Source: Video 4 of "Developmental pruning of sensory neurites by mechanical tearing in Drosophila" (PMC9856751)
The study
The authors image class IV dendritic arborization (c4da) sensory neurons in living Drosophila pupae. These neurons are known to prune their larval dendrites during metamorphosis, and the authors ask how dendrites are separated from the cell body.

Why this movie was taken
Cell bodies and proximal dendrites are wrapped by glia, while more distal dendrites contact epidermal cells, so the authors tracked landmarks in each. One c4da neuron is labelled with ppk-eGFP and epidermal cell junctions with ECad::GFP; no experimental treatment is stated. Single panel, shown in grey with signal dark. Hand-drawn coloured traces, which build up over time, give the positions of the neuron cell body (red), a dendrite branchpoint (blue/cyan) and a junction where three epidermal cells meet (yellow). Spinning disk imaging, one frame every 5 min; the printed clock runs from 0 to 495 min, starting at 0 h after puparium formation. Focus was adjusted every 1-2 h. No scale bar is visible.

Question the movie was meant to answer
How do the positions of the cell body, dendrite branchpoint and epidermal junction change over time relative to one another, and what happens to the dendrites?

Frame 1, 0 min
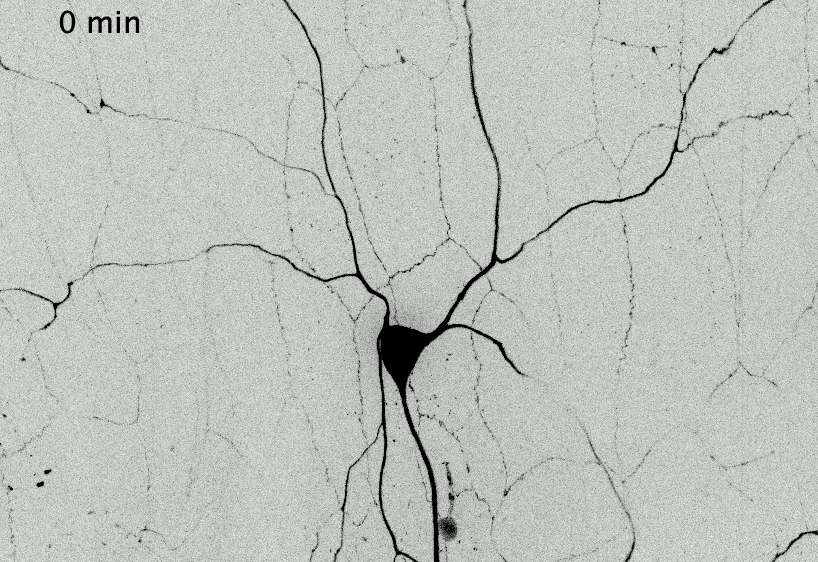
The larval sensory arbor is still intact at the onset of metamorphosis. This c4da neuron, filled with ppk-eGFP, has a compact cell body from which smooth primary dendrites run without gaps into branches that spread over the epidermis. The thick, unbranched process leaving the tapered pole, opposite the two main dendrite trunks, is probably the axon. Thin, dotted lines meeting at vertices are probably ECad::GFP at the adherens junctions of the large larval epidermal cells, although fine terminal dendrites could account for some of them.

The neuron therefore has two kinds of attachment: unlabelled glia wrap the cell body and proximal dendrites, while distal dendrites contact the epidermis. In larvae, this arbor senses noxious stimuli. From other work, the steroid hormone ecdysone triggers pruning in early pupae: the proximal dendrite cytoskeleton is locally dismantled, dendrites are severed and epidermal cells engulf the debris, while the axon survives. Tissue movements during metamorphosis might also load the dendrites mechanically. If cell body and epidermis move differently, the dendrite between them could be stretched; if they move together, it should not be. Tracking the three landmarks tests this. At 0 min no dendrite is visibly severed, and the trunks lack the swellings and thinning expected of degeneration.

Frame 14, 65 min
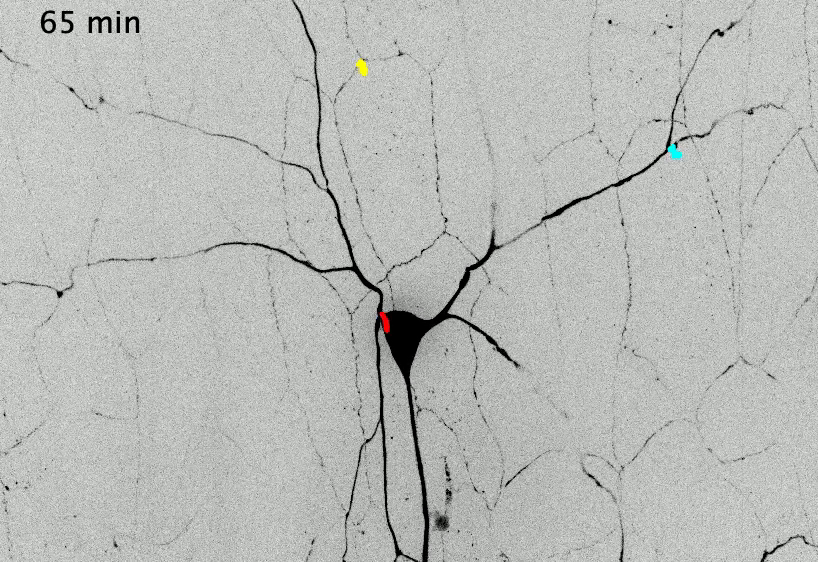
The arbor is still connected, but its processes are being pulled straight, mostly after about 45 min. The dendrite running to the tracked branchpoint loses its bends and the presumed axon loses its curve, so both now look taut. Until 60 min the cell body, epidermal junction and branchpoint drift almost equally, away from the axon side, so most of this shift is movement of the whole body wall or pupa rather than of the neuron. Only in the last 5 min does the soma step ahead of the junction, by about a tenth of its own length. The branchpoint also slips slightly toward the soma, so the distance between them falls by a few per cent. A dendrite that straightens without its ends separating has probably taken up slack or shortened, perhaps by cytoskeletal remodelling; a pull out of the imaged plane is another possibility. The axon may straighten because the soma steps away from it or for the same out-of-plane reason.

Trunks also become less uniform, with thicker stretches and an angular kink near the cell body, possibly early cytoskeletal change. No severing is established: the dendrite that fades above the proximal fork does so as a broad blur, and the lateral branch reappeared by 10 min before fading again, so both more likely left focus.

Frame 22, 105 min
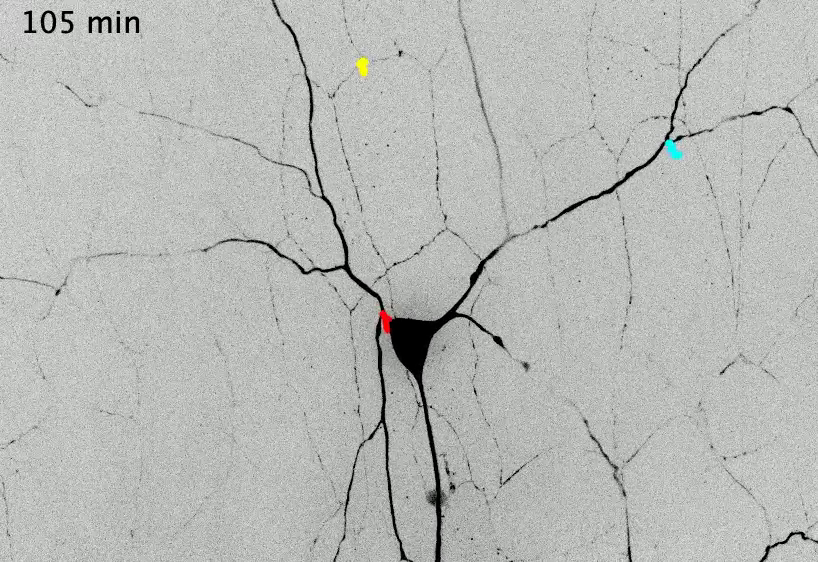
The soma makes a brief excursion rather than a lasting shift: it hops farther from the axon side by 70 min, falls back by about 80 min and then barely moves. The epidermal junction hardly moves meanwhile, so tissue around the soma probably jerks independently of the epidermis, perhaps in a muscle twitch. What remains is a small sideways displacement of the soma, toward the tracked trunk. The angular kink in that trunk opens out, and the opposite trunk loses its bend beside the soma. Soma and branchpoint no longer approach each other, so these segments straighten without the dendrite's ends separating much: slack close to the soma is probably being used up. One side branch instead gains a sharp bend, so loading is probably uneven.

The lateral dendrite is the best candidate for early degeneration. From about 85 min it gathers a persistent swelling with a thinned stretch and small terminal bulb beyond it, which fits local cytoskeletal breakdown. Its apparent distal continuation is visible across a gap, but a dip out of focus could hide a connection, so severing is unproven. The dendrite above the proximal fork has reappeared, supporting focus loss there earlier. The main trunks and axon remain continuous.

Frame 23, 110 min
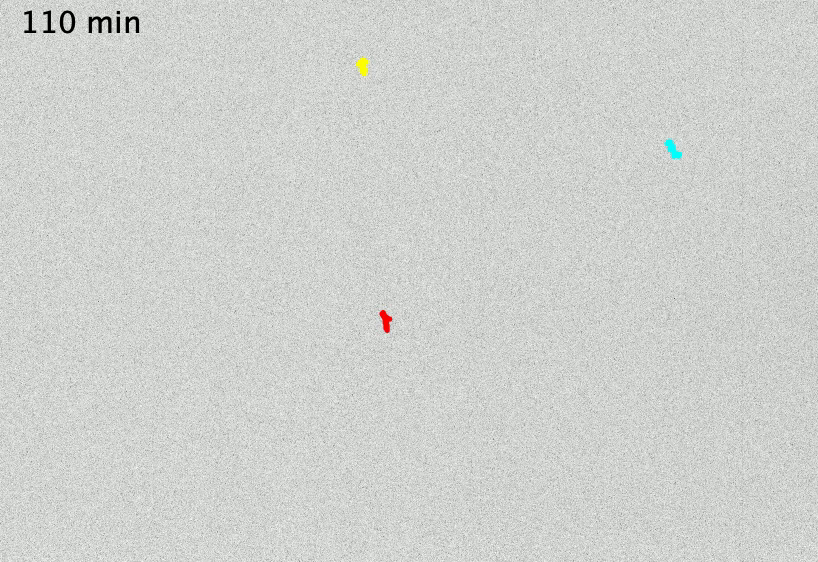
This frame says nothing about the neuron's state, because the ppk-eGFP signal and the thin ECad::GFP-like outlines vanish together within 5 min, leaving only background noise. Pruning cannot explain that: from other work, it removes dendrites over hours and spares the cell body and axon, both of which were bright and continuous at 105 min. Even if the neuron had burst and lost its cytosolic GFP, the epidermal junctions should have remained. A missed focal plane or failed exposure during the periodic refocusing is much more likely.

The landmark traces remain because they are drawn on the movie. They barely change, and with no tissue visible they cannot show whether the cell body, branchpoint or junction moved. Tension, continuity and severing of the dendrites are therefore unresolved here. When signal returns, the swollen lateral dendrite will be informative: a persistent gap in good focus would support local breakdown.

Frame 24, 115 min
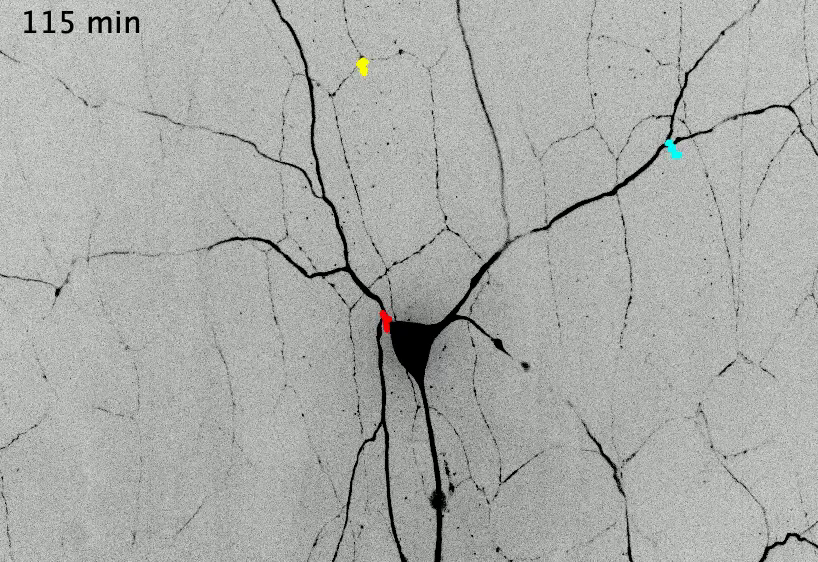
The neuron survived the blank frame: the cell body, main dendrite trunks and presumed axon are again bright and joined, and the dotted ECad::GFP-like epidermal outlines return with them. That supports a failed or defocused exposure at 110 min, not loss of cytosolic GFP. The landmark traces have barely advanced, so there is no sign of a sudden shift between soma and epidermis.

The lateral dendrite still looks the most compromised. Its swelling narrows to a fine tip, with a faint bulb just beyond an apparent gap and the probable distal continuation farther out. Persistence through refocusing favours local thinning, probably from cytoskeletal breakdown, but the bulb is blurred, so a dim or out-of-plane bridge could remain and severing is not proven.

The trunk toward the tracked branchpoint has a thickened stretch near the soma and then pales at its fork. Because it fades diffusely and resumes as a thick dendrite beyond, it may simply dip out of focus; early thinning is the alternative.

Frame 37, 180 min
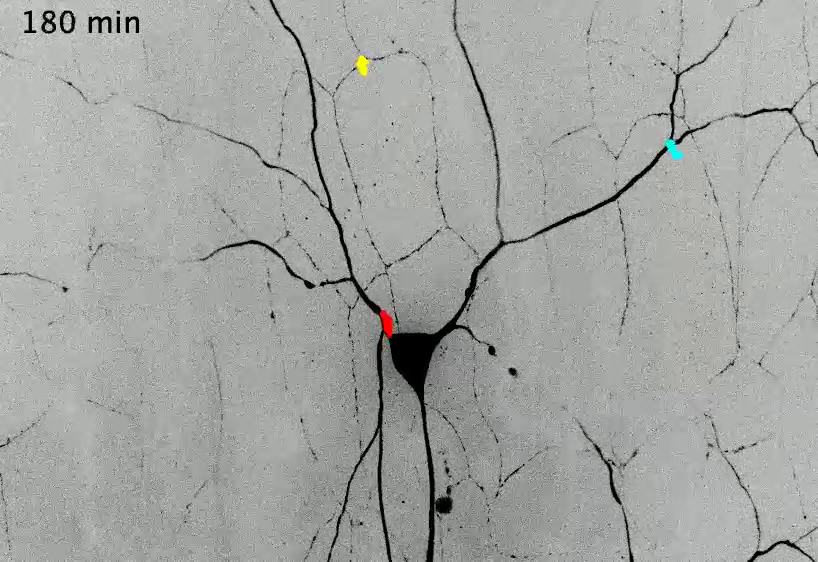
The neuron's cell body now creeps steadily toward the axon side, where earlier it had held almost still, while the epidermal junction and branchpoint stay put. The dendrites between them are therefore slightly lengthened, which fits the stretch of the tracked dendrite beyond its proximal fork becoming straighter. That fork is again sharp and continuous, so its earlier paling was focus loss. The trunk below it is still kinked, so strain is probably unequal along it.

Local breakdown now affects two thinner dendrites. The lateral one ends in a rounded swelling on a thinning stalk, and its detached-looking bulb stays separate in good focus, making severing likely. Between about 170 and 180 min, the side dendrite off the opposite trunk pinches at its sharp bend: a short stump stays on the fork, a new swelling forms just beyond, and only a faint thread spans the gap, so it may still be joined. Cytoskeletal loss could weaken these sites and modest tension help break them, but this movie cannot separate the two. The presumed axon remains continuous, sliding past a round body that is therefore not an axonal swelling.

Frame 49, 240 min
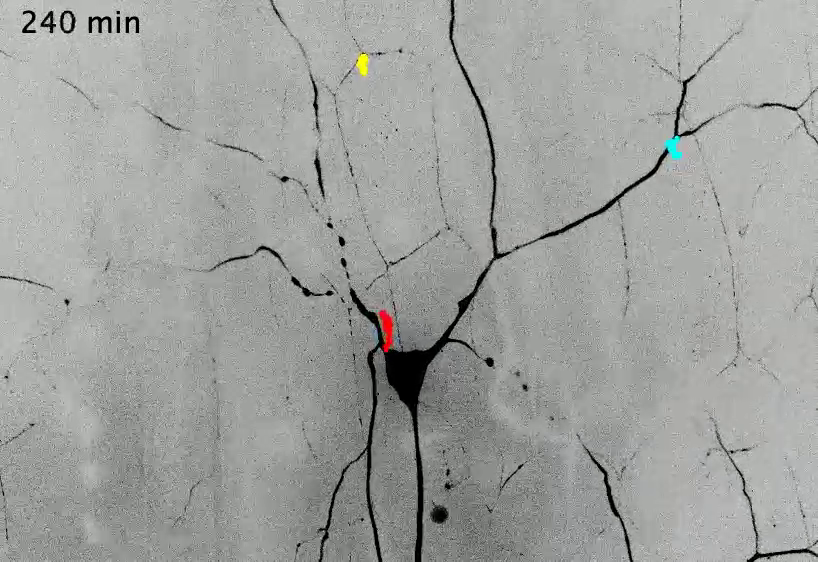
The neuron is now dismantling a main proximal dendrite while its cell body keeps moving toward the axon side. The trunk opposite the tracked branchpoint is continuous at 180 min, then thins and beads around its proximal fork from about 210 min; by 240 min a row of separate beads lies between a thick stump and the distal dendrite, and the side dendrites there are also cut off or nearly so. Microtubule loss probably lets the stretched tube pearl and break, though thin bridges could be too dim to see.

The epidermal junction and branchpoint hardly move, so the distance from soma to epidermal landmarks grows. The tracked trunk loses its kink and its fork is drawn toward the soma, while a process on the axon side buckles near the soma, both expected from a pull in this direction. Because this trunk stays intact, displacement alone seems insufficient; local weakening probably decides where breaks occur. The detached lateral bulb breaks into fading fragments, strengthening the case for severing there.

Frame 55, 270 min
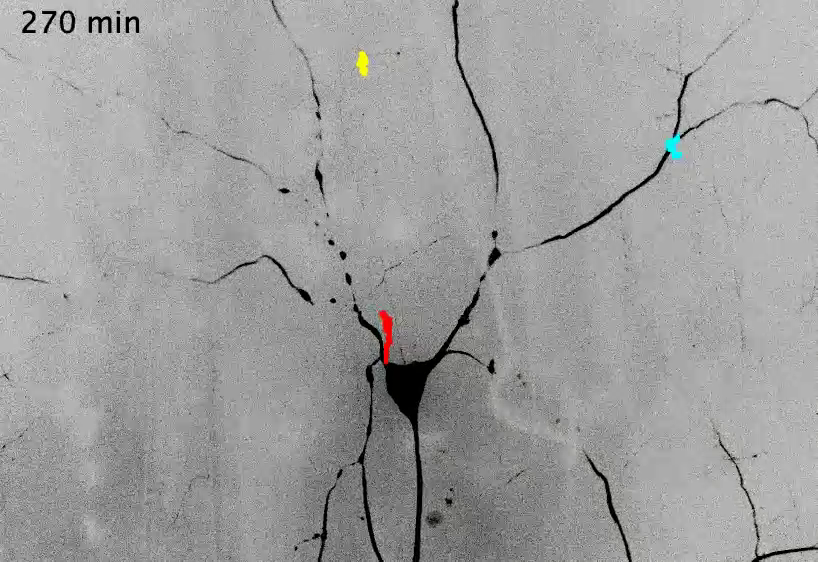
The neuron is now dismantling its second main trunk, the one toward the tracked branchpoint, as the cell body keeps creeping toward the axon side. The epidermal junction and branchpoint stay put, and the trunk's proximal fork no longer follows the soma, so the segment between them lengthens. From about 255 min it narrows below the fork, then beads; by 270 min the fork is a swollen knot with very thin connections to both daughter dendrites, which stay thick farther out. Thin bridges may persist, so complete severing is unproven.

This weakens my earlier argument that the trunk's integrity made displacement insufficient: it may simply have failed later, as strain built up or its cytoskeleton weakened. Probably both contribute.

On the opposite trunk, the side dendrite's cut end pulls away from an isolated bead, which supports true severing there. The axon-side process that buckled now thins below a swelling near the soma. The cell body and presumed axon stay thick and continuous, so the loss is selective for dendrites.

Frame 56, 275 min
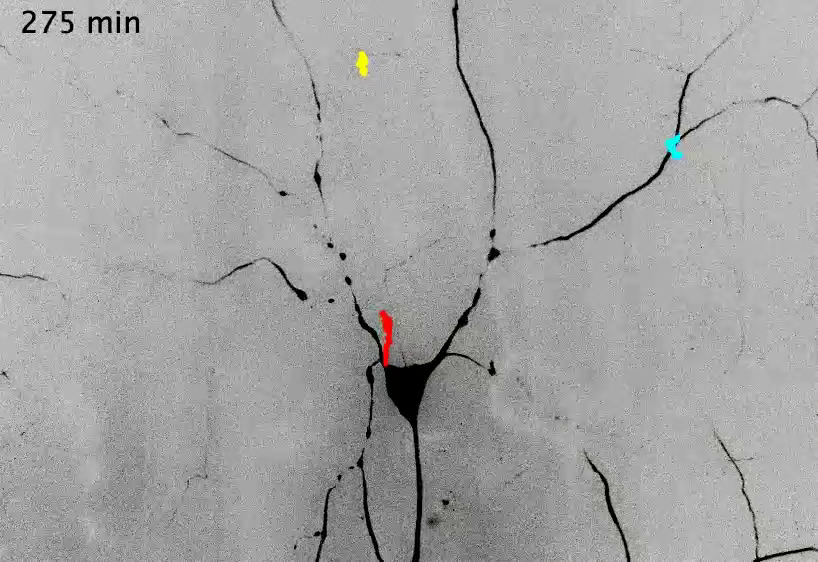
The neuron's remaining proximal dendrites are thinning toward invisibility at almost the same time. On the trunk toward the tracked branchpoint, the neck below the fork was thin but joined at 270 min. Now the soma-side stump tapers to a point, with only a faint, beaded remnant between it and the fork knot. The thin link from the knot to the tracked dendrite has also nearly vanished, so the fork looks almost isolated. Cytosol has probably drained from failing necks into neighbouring swellings. A tether too dim to see could remain, so severing is not established.

The axon-side process, probably a dendrite too, shows a gap between a bead and its fork, and the side branch there resolves into beads. These gaps appear within one interval and may be bridged by threads too thin to see. The soma creeps toward this process while the epidermal landmarks stay put, and its fork is carried the same way but less far, which should slacken it near the soma rather than stretch it. Its thinning therefore favours local cytoskeletal breakdown, with tension perhaps helping on the opposite trunks. The presumed axon stays thick and continuous.

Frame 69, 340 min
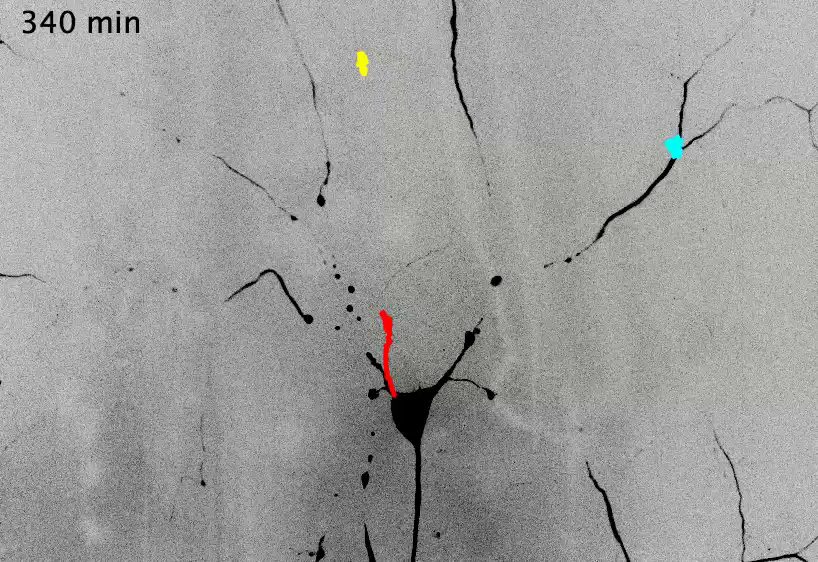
The neuron has now separated from most of its dendrites, and its cell body keeps only short stumps and a thick, continuous presumed axon. The axon-side process and the opposite trunk break next to the soma by about 310 min, leaving rounded or bent stubs. On the tracked side, the fork knot's beaded links to its two daughter dendrites dwindle. Between about 315 and 325 min the knot springs toward the soma, about three times as far as the soma moves, while the tracked dendrite's thick end draws back the other way and turns wavy. Ends recoiling in opposite directions suggest that the links held tension until they gave way, although degeneration could also curl and shorten the free dendrite. The neck between knot and soma, gapped for most of the interval, looks continuous at 325 min, perhaps because the recoil shortened and thickened it. It parts by 330-335 min, though an invisible tether could remain.

The soma moves farther toward the axon side while the epidermal landmarks nearly hold still. Detached beads near the soma shift about as far as it does, and more distant cut ends shift less. Pieces with no visible link are unlikely to be towed by the neuron, so surrounding tissue, perhaps the glial wrap, probably carries them. Dendrites spanning this gradient would be stretched.

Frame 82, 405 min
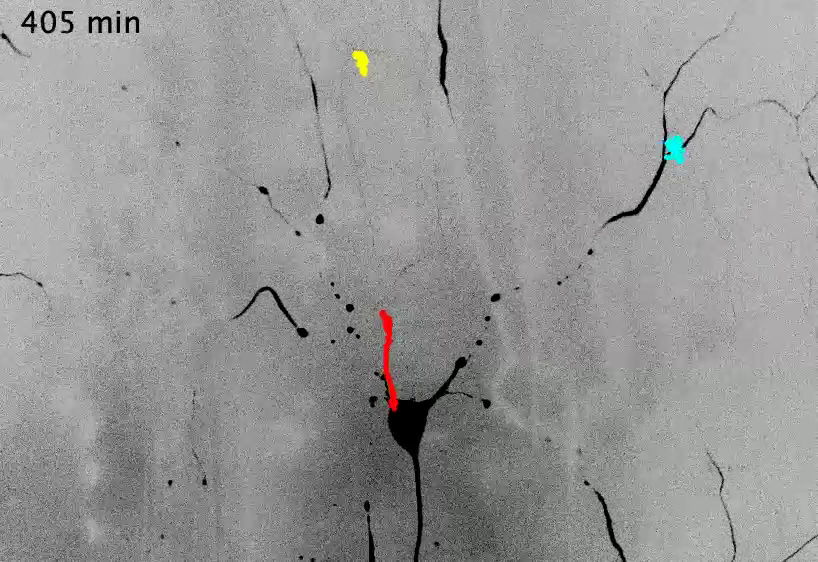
The neuron is now trimming what remains rather than cutting new trunks, while its cell body keeps only a shrinking stump, side twigs and a thick, continuous presumed axon. The main stump draws back toward the soma, and its pointed tip collapses into a round bulb. From about 375 min, beads line the gap to the fork knot. Some probably pinched off the tip, and others may come from a tether too thin to see. The stub next to the soma also breaks into beads.

The cell body slips a little farther toward the axon side until about 390 min, then partly back by 405 min. The knot and several cut dendrites follow it in both directions, moving as far or farther, which supports carriage by surrounding tissue. The epidermal landmarks do not share the back-and-forth slip, but after about 395 min the branchpoint, and less clearly the junction, begin to shift sideways, so the epidermis is starting to move too. The tracked dendrite still looks thick near its branchpoint, but its cut end recedes behind a string of beads. With no visible link to the soma, this loss favours continuing degeneration over stretch.

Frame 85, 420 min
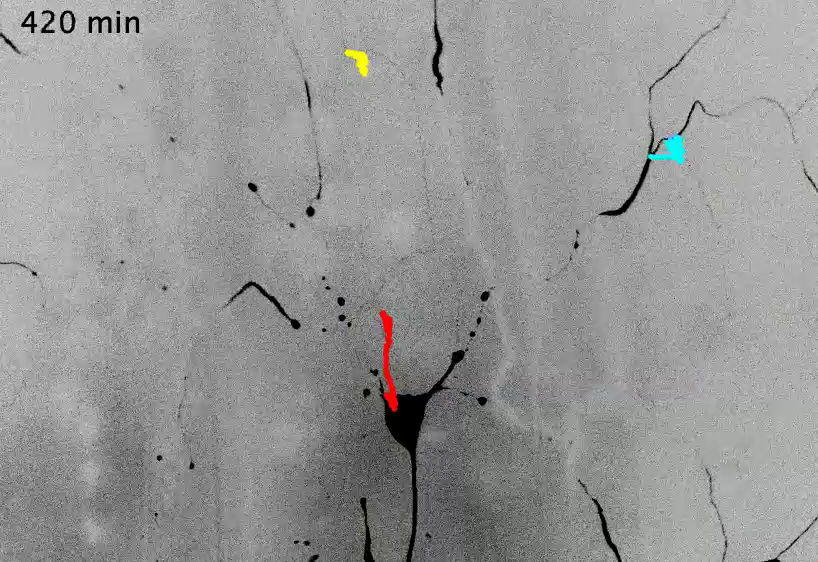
The neuron makes no new major cut in this interval; its severed dendrites continue to deform while the cell body keeps its short stump and continuous presumed axon. The large detached dendrite above the soma buckles into bends, with an uneven swelling at its cut end, and its faint tail, still visible at 415 min, cannot be seen at 420 min. Buckling shows that this piece is not held taut; compression by moving tissue or a failing cytoskeleton could cause it, and the tail may only have left focus. The last beads between the fork knot and the tracked dendrite fade or regroup into a short, bent string, so no continuous tether is visible there.

The branchpoint, knot and several cut dendrites shift sideways in steps through the interval, and the epidermal junction moves the same way; the soma moves less. The soma and the cut dendrites off the opposite trunk also edge back toward the former arbor, so the soma and branchpoint come slightly closer. Shared tissue movement probably explains most of this, although whole-pupa drift may contribute. Breakdown without further stretch favours degeneration as the process acting on these detached pieces; visible engulfment by epidermal cells cannot be judged here.

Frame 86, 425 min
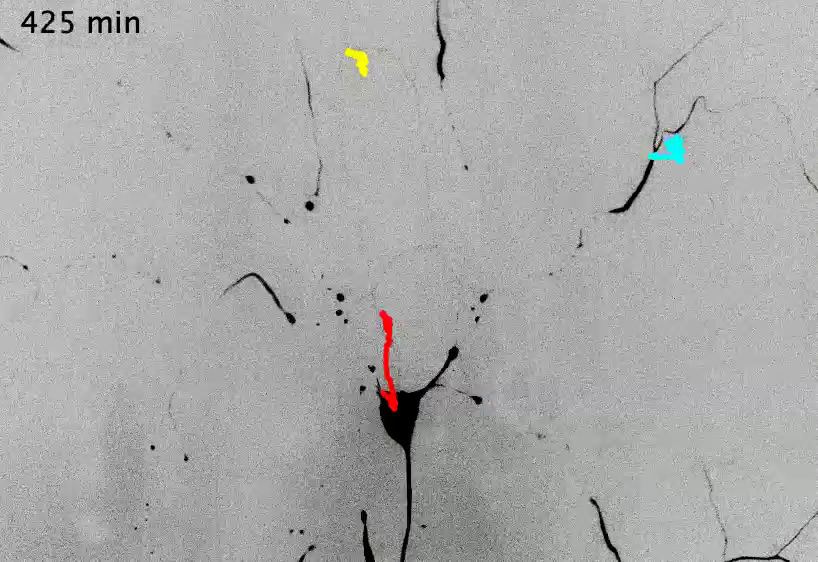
The neuron shows no beaded link beside its main stump any longer, while the cell body, stump and presumed axon stay joined. At 420 min, a row of beads runs almost from the stump's bulb to the fork knot; by 425 min the part beside the bulb is clear and only two small beads lie close to the knot. Either the nearest beads faded or an invisible tether snapped and the row recoiled toward the knot. The second would mean that a thin link had lasted until now, but one interval cannot decide, and the focal plane also seems to have changed.

Among the severed dendrites, the piece on the axon side draws farther back from the soma, and the distal lateral piece loses its thin tip. The large piece above the soma hardly shortens beyond the general shift of its surroundings. Since these ends have no visible link to the soma, retraction where it occurs favours degeneration, although a thin tip could simply have left focus.

The soma and pieces on the lateral side shift one way, the tracked dendrite slightly the other, so tissue movement is not uniform. The background changes too, so refocusing could account for some of this shift and for the paler twigs.

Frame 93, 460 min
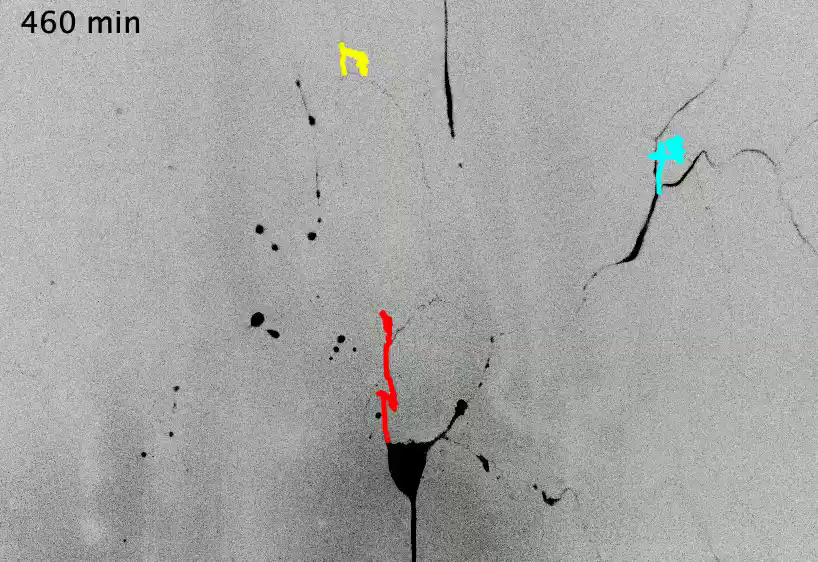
The neuron's surroundings now move strongly toward the axon side, though not yet as one block, and its severed dendrites keep falling apart. After about 440 min the soma and tracked branchpoint travel by similar distances, roughly one cell-body width, so the spacing between them barely changes. The detached pieces off the opposite trunk move only about half to four-fifths as far. The epidermal junction starts late and by 460 min lags the soma by about a third of a cell-body width, so the tissue between them is still being stretched a little, although the junction is faint. Broad tissue movement or whole-pupa drift probably carries most of this, with local differences on top.

The lateral bent fragment shows degeneration most clearly: it swells by 435 min, then loses its tail and rounds into two bodies, probably as its remaining cytoskeleton fails and membrane and cytosol collect into beads. The fork knot shrinks into a string of smaller beads by 450 min, and the soma's side twig thins until its bulb looks isolated. None of these changes requires traction from the soma. The cell body, main stump and presumed axon remain joined. Fragments near the field's edge move out of view or focus, so their disappearance does not show clearance.

